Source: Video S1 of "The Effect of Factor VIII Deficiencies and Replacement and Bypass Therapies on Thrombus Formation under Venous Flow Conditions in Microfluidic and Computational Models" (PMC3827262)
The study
The authors perfuse human whole blood from healthy controls and people with haemophilia A (factor VIII deficiency) through microfluidic channels over a surface coated with type 1 fibrillar collagen and lipidated tissue factor (TF), and film what accumulates. They also model thrombin generation computationally.

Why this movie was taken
It is the normal control, with blood from a donor without factor VIII deficiency, for comparison with movies of mild, moderate and severe deficiency. Recalcified blood flows from top to bottom at a venous wall shear rate of 100 s−1 over 2.3 fmol TF/cm2. Blue is Pacific Blue anti-CD41 (platelets); green is Alexa Fluor 488-labelled fibrinogen added to the blood (fibrinogen and fibrin). Widefield fluorescence, 40X, single panel, at the upstream edge of the collagen-TF patch. The printed clock runs from 00:00:03 to 00:04:42 over 18 frames, about 16 s apart on average. Scale bar 50 µm.

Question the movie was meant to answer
In normal blood under venous flow, when, where and in what pattern do platelets and fibrin(ogen) accumulate on the surface?

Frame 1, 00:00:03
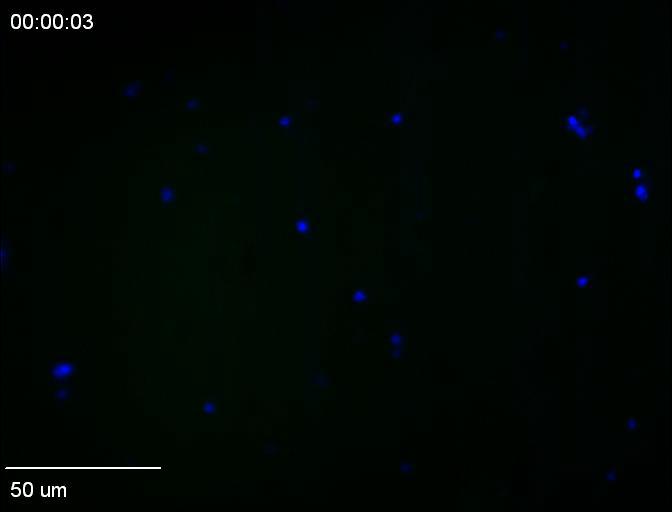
Normal blood has only just met the collagen-TF surface, and platelets are at the earliest stage of capture, with no clot yet. Anti-CD41 marks about two dozen platelets, scattered mostly as single, compact cells with a few pairs or small groups. Most are round rather than streaked along the flow, so they are probably attached or moving slowly, though one frame cannot prove firm adhesion; the dimmer ones may lie out of focus. Labelled fibrinogen gives only a faint, diffuse haze, as expected of soluble protein in plasma, with no fibres and no visible enrichment around platelets.

From other work, platelets bind collagen through GPVI and integrin α2β1, helped by VWF and GPIb, then activate, release ADP and thromboxane, and recruit others through αIIbβ3 (CD41 is its αIIb chain), which binds fibrinogen. Meanwhile TF with factor VIIa makes factor Xa and a little thrombin. Factor VIIIa with IXa on activated platelets then makes much more Xa, and the resulting thrombin burst converts fibrinogen to fibrin. Flow opposes this by washing away enzymes while delivering fresh platelets and substrate.

This control, with factor VIII intact, asks when platelet deposits form, and whether fibrin follows them in time and grows from them.

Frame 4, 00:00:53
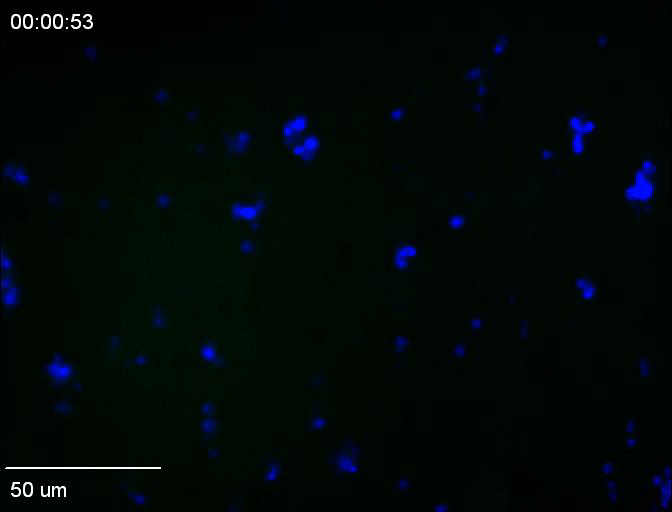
Platelets have moved from first capture to small-scale aggregation, with attached cells now serving as sites where others stop. Several early platelets or groups hold their places and gain neighbours: the pair near the right edge becomes a compact cluster about 10 µm across, and a nearby single cell becomes a small group. New clusters also form on previously bare surface, while some singles stay put without recruiting. This patchiness suggests that local collagen contact and activation, probably with ADP and thromboxane release, matter more than arrival alone.

Persistence over tens of seconds confirms firm adhesion for many cells, but at least two bright singles from the first frame disappeared within about 17 s, so not all were stably attached.

Labelled fibrinogen remains a diffuse haze, even around the largest clusters. Fibrinogen bridging αIIbβ3 may be too sparse to detect here, and thrombin has evidently not yet produced visible fibrin. Platelet accumulation therefore leads.

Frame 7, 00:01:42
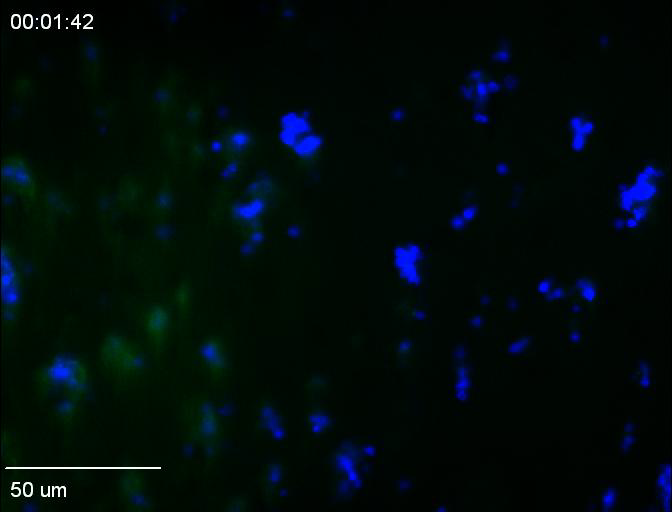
Clotting is probably now beginning: fibrin(ogen) concentrates on the surface for the first time, after platelet aggregation is under way. Faint enrichment appears around a few platelet deposits at about 00:01:09, is clear by 00:01:26 and strengthens by 00:01:42, suggesting that local thrombin has passed the level needed to make fibrin. Fibrinogen bound to activated αIIbβ3 could contribute, but halos extending beyond the platelets and faint streaks along the flow favour early fibrin.

The starting sites are set by region more than by platelet mass. In the left half, fibrin(ogen) surrounds tiny dim deposits and larger ones alike, including the left-edge aggregate, whereas deposits of every size at centre and right have little. The lead is several times larger than the unevenness of the plasma haze, so illumination alone does not explain it. Local TF activity or procoagulant platelets may decide where fibrin starts.

Platelets keep accumulating meanwhile, and their bright CD41 area about doubles from 00:00:53. The central trio becomes a compact aggregate extending downstream, the right-edge cluster enlarges, and a new loose group assembles at upper right. A nearby Y-shaped group keeps its area of about 40 µm² but becomes more compact, so growth remains site-specific and some deposits may already be contracting or rearranging.

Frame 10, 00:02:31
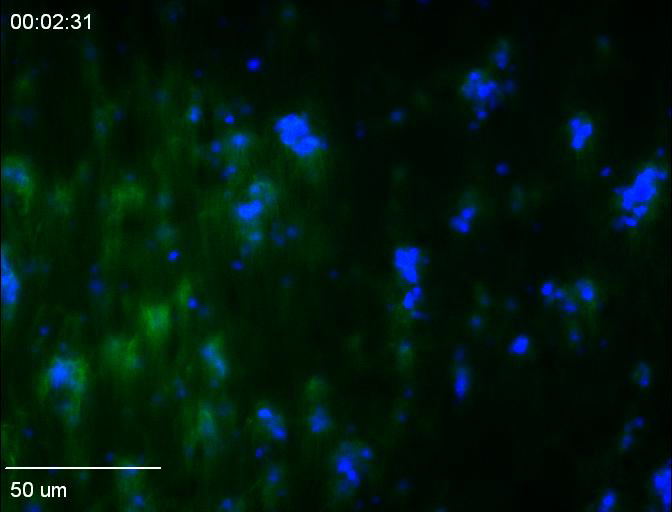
Thrombin activity is now probably outpacing its removal by flow, and fibrin formation takes over from platelet capture as the main change. Fibrin(ogen) rises faster with each interval after 00:01:42, strengthening around the deposits that had it first and spreading onto the surface between them, where fine streaks run along the flow. These look like young fibrin fibres, aligned by shear as they polymerise; fibrinogen bound to αIIbβ3 would stay on the platelets.

By 00:02:31 faint signal also borders the large aggregates, extending downstream of the upper one and edging the right-edge cluster and Y-shaped group. Their earlier lack of fibrin was therefore at least partly delay. The left half still leads more than twofold, which uneven illumination explains only in part.

Platelets still arrive, mostly as singles, and a small group lodges just downstream of the central aggregate by 00:01:58 and stays. Recruitment now differs between sites: the central aggregate itself has stopped expanding and the right-edge cluster gains only about a fifth in area, while the loose upper-right group roughly doubles and fills its gaps. The Y-shaped group tightens slightly at constant area, which fits contraction or rearrangement better than recruitment.

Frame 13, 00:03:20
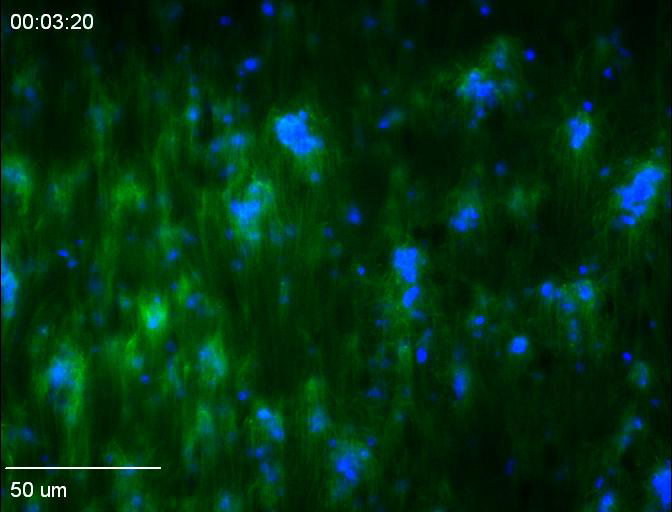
Fibrin formation is now building a network, at a rate well above that of the previous interval, probably because the intact factor VIIIa-IXa complex on activated platelets is sustaining a thrombin burst, though this control alone cannot prove that source. The step up in rate is already present by 00:02:47, after which fibrin(ogen) rises by similar, only slightly growing amounts to 00:03:20, and individual fibres become resolvable. Between deposits most run along the flow, but around the central, upper-right and right-edge aggregates short fibres also fan outward, as if polymerising from the platelet surface. The right half now gains fibrin as fast as the left, which supports delay rather than a lasting lack of fibrin at the late sites.

Fibrin(ogen) signal also increases over the aggregates themselves; widefield imaging cannot tell coating from infiltration. Most large aggregates keep their outlines, but the left-central one enlarges by about 40% at 00:03:20, so embedding in fibrin does not prevent recruitment. Singles also keep lodging across the surface, including one that stays just downstream of the central aggregate. In the left half, a fibrin-rich patch with only faint CD41 gains bright platelets by 00:02:47, so early fibrin may itself help capture platelets; in other work, platelets adhere to fibrin at low shear through αIIbβ3 and, less strongly, GPVI (PMC5838801).

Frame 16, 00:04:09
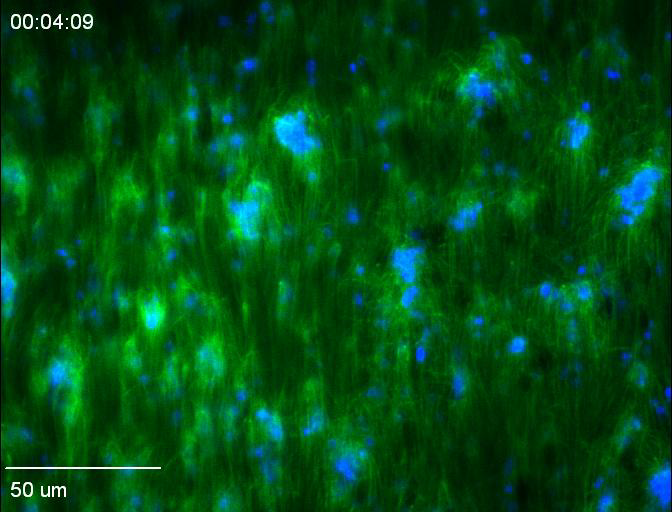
Fibrin is now consolidating from scattered origins into a nearly continuous mesh, and it accumulates at an almost constant rate rather than an accelerating one. Thrombin activity has therefore probably levelled off at a high value, or fibrinogen supply to the growing mesh has become limiting; the movie does not report thrombin and cannot separate these. Many fibres seen at 00:03:20 keep their positions and brighten, suggesting that fibrin monomer adds onto anchored fibres while new ones fill the gaps.

The right half has essentially caught up. Its remaining dimness, like that of the upstream margin, is no greater than the unevenness already present in the plasma haze at the start, so it probably reflects illumination rather than less fibrin. Fibres radiate and arch from the upper-right aggregate, and long ones trail downstream from the right-edge cluster, while away from the aggregates most fibres follow the flow.

The large aggregates mostly keep their outlines while fibrin(ogen) signal over them strengthens. The left-central one is an exception, extending downstream by 00:03:37 before holding its shape. Single platelets still arrive, and two that lodge by 00:03:53, at the upstream margin and upstream of the central aggregate, remain at 00:04:09. Capture therefore continues, but fibrin now dominates clot growth.

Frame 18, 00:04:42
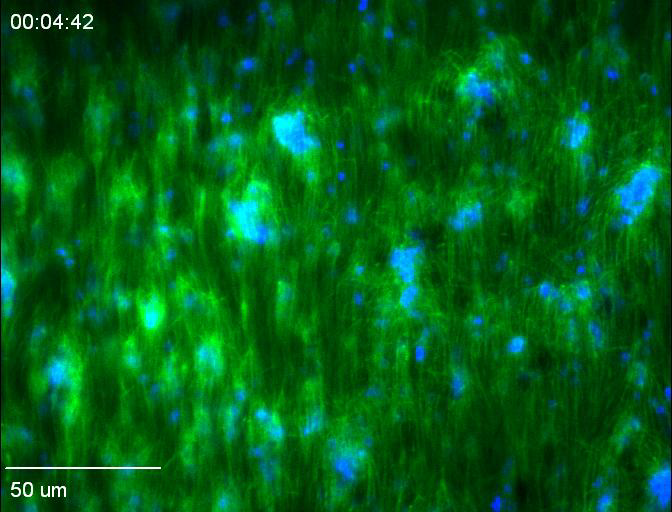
Thrombin is probably still active when the movie ends, because fibrin keeps accumulating without a plateau, at about the same rate as in the previous minute. That near-constant rate suggests sustained conversion of fibrinogen rather than a thrombin burst that is still growing. Recognisable fibres hold their positions and brighten, so new fibrin mainly adds to and fills in an anchored mesh. Signal also intensifies over the left-half deposits and left-central aggregate. The upstream margin looks dimmer, but only as much as the plasma haze did at the start, so a real lack of fibrin there is not shown.

Platelet capture has not stopped: by 00:04:26 the left-central aggregate gains platelets at its downstream edge, and they remain at 00:04:42. This edge has much less fibrin(ogen) signal than the older core, suggesting that fibrin coats or infiltrates platelets after they arrive. Other singles appear on the mesh, some too recently to prove firm adhesion.

In this normal control, then, platelets form patchy deposits within the first minute, fibrin appears around some of them from about 00:01:09, and flow-aligned fibres later join them into a mesh. Fibrin starts near platelets but its starting region does not follow platelet mass. This control alone cannot show factor VIII's contribution.

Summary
Normal blood builds this clot in two overlapping stages. Platelets first stick to the collagen-TF surface and recruit others. Known biochemistry then has TF-VIIa start thrombin production, and factor VIIIa-IXa on activated platelets amplify it until fibrin forms faster than flow clears thrombin and fibrin monomer. The movie shows platelets and fibrin(ogen), not thrombin itself.

At 00:00:03 platelets were mostly scattered singles; by 00:00:53 some had become small clusters, while fibrinogen stayed diffuse. Fibrin(ogen) gathered faintly around a few left-half deposits from about 00:01:09 and clearly by 00:01:26. Its rise sped up until about 00:02:47 to 00:03:20, as flow-aligned streaks became resolvable fibres, then continued at a nearly constant rate. By 00:04:09 an almost continuous mesh linked the deposits, and it was still brightening at 00:04:42. Constant accumulation suggests that thrombin activity levelled off or fibrinogen supply became limiting. Most large aggregates kept nearly constant outlines after about 00:03:04, except the left-central one, which enlarged at about 00:03:20 and again by 00:04:26. Single platelets lodged across the surface throughout.

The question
Platelets accumulate first, from 00:00:03, as patchy clusters separated by sparsely covered surface (00:00:53, 00:01:42). Fibrin(ogen) follows from about 00:01:09, around left-half deposits of various sizes, then spreads between deposits as flow-aligned fibres (00:02:31) and becomes a mesh (00:03:20 to 00:04:42). The left half's early lead is far larger than the unevenness of the plasma haze, so it is probably real; the right half catches up by about 00:04:09. The dimmer upstream margin at the end can be explained by that unevenness.

The movie answers order, timing and pattern clearly for this field. Focus may still differ across it, and widefield imaging cannot separate fibrin coating from infiltration. One field from one normal sample cannot show donor variation. In the companion severe-deficiency movie, platelets accumulate but almost no fibrin appears by 00:05:10, and in the mild one fibrin is later and stays near the aggregates. This fits a need for factor VIII in fibrin formation more than in platelet capture, although single movies from different donors do not prove it.

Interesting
1. Early fibrin depends on region rather than deposit size (00:01:42). Local TF hotspots or procoagulant platelets could set the starting sites. In other work at venous shear, factor Xa sat on focal platelets while thrombin and fibrin(ogen) spread over the whole thrombus (PMC2861630), which fits local starts followed by catch-up. Confidence is fairly high for the pattern and low for the cause. Labelled TF and annexin V or lactadherin for phosphatidylserine would test this.

2. Fibres fan and arch around the central, upper-right and right-edge aggregates but follow the flow closely elsewhere (00:04:09). Platelets may anchor fibrin through αIIbβ3, or aggregates may deflect the flow. The pattern is fairly certain, the cause is not. Tracer beads would map flow; blocking αIIbβ3 after aggregates form, with confocal imaging, would test anchorage.

3. Most large aggregates nearly stop expanding while singles lodge across the mesh. Fibrin might shield aggregates yet capture platelets elsewhere, but the central aggregate stopped growing by about 00:01:42, before it had much fibrin, and the left-central one grew while rich in fibrin, so shielding is doubtful. The Y-shaped group tightens at constant area from about 00:00:53 to 00:02:31, mostly before fibrin borders it, so contraction or rearrangement can begin early. Confidence is low to moderate for the causes. Confocal volumes, blocking fibrin polymerisation with GPRP, and myosin inhibition would separate these.

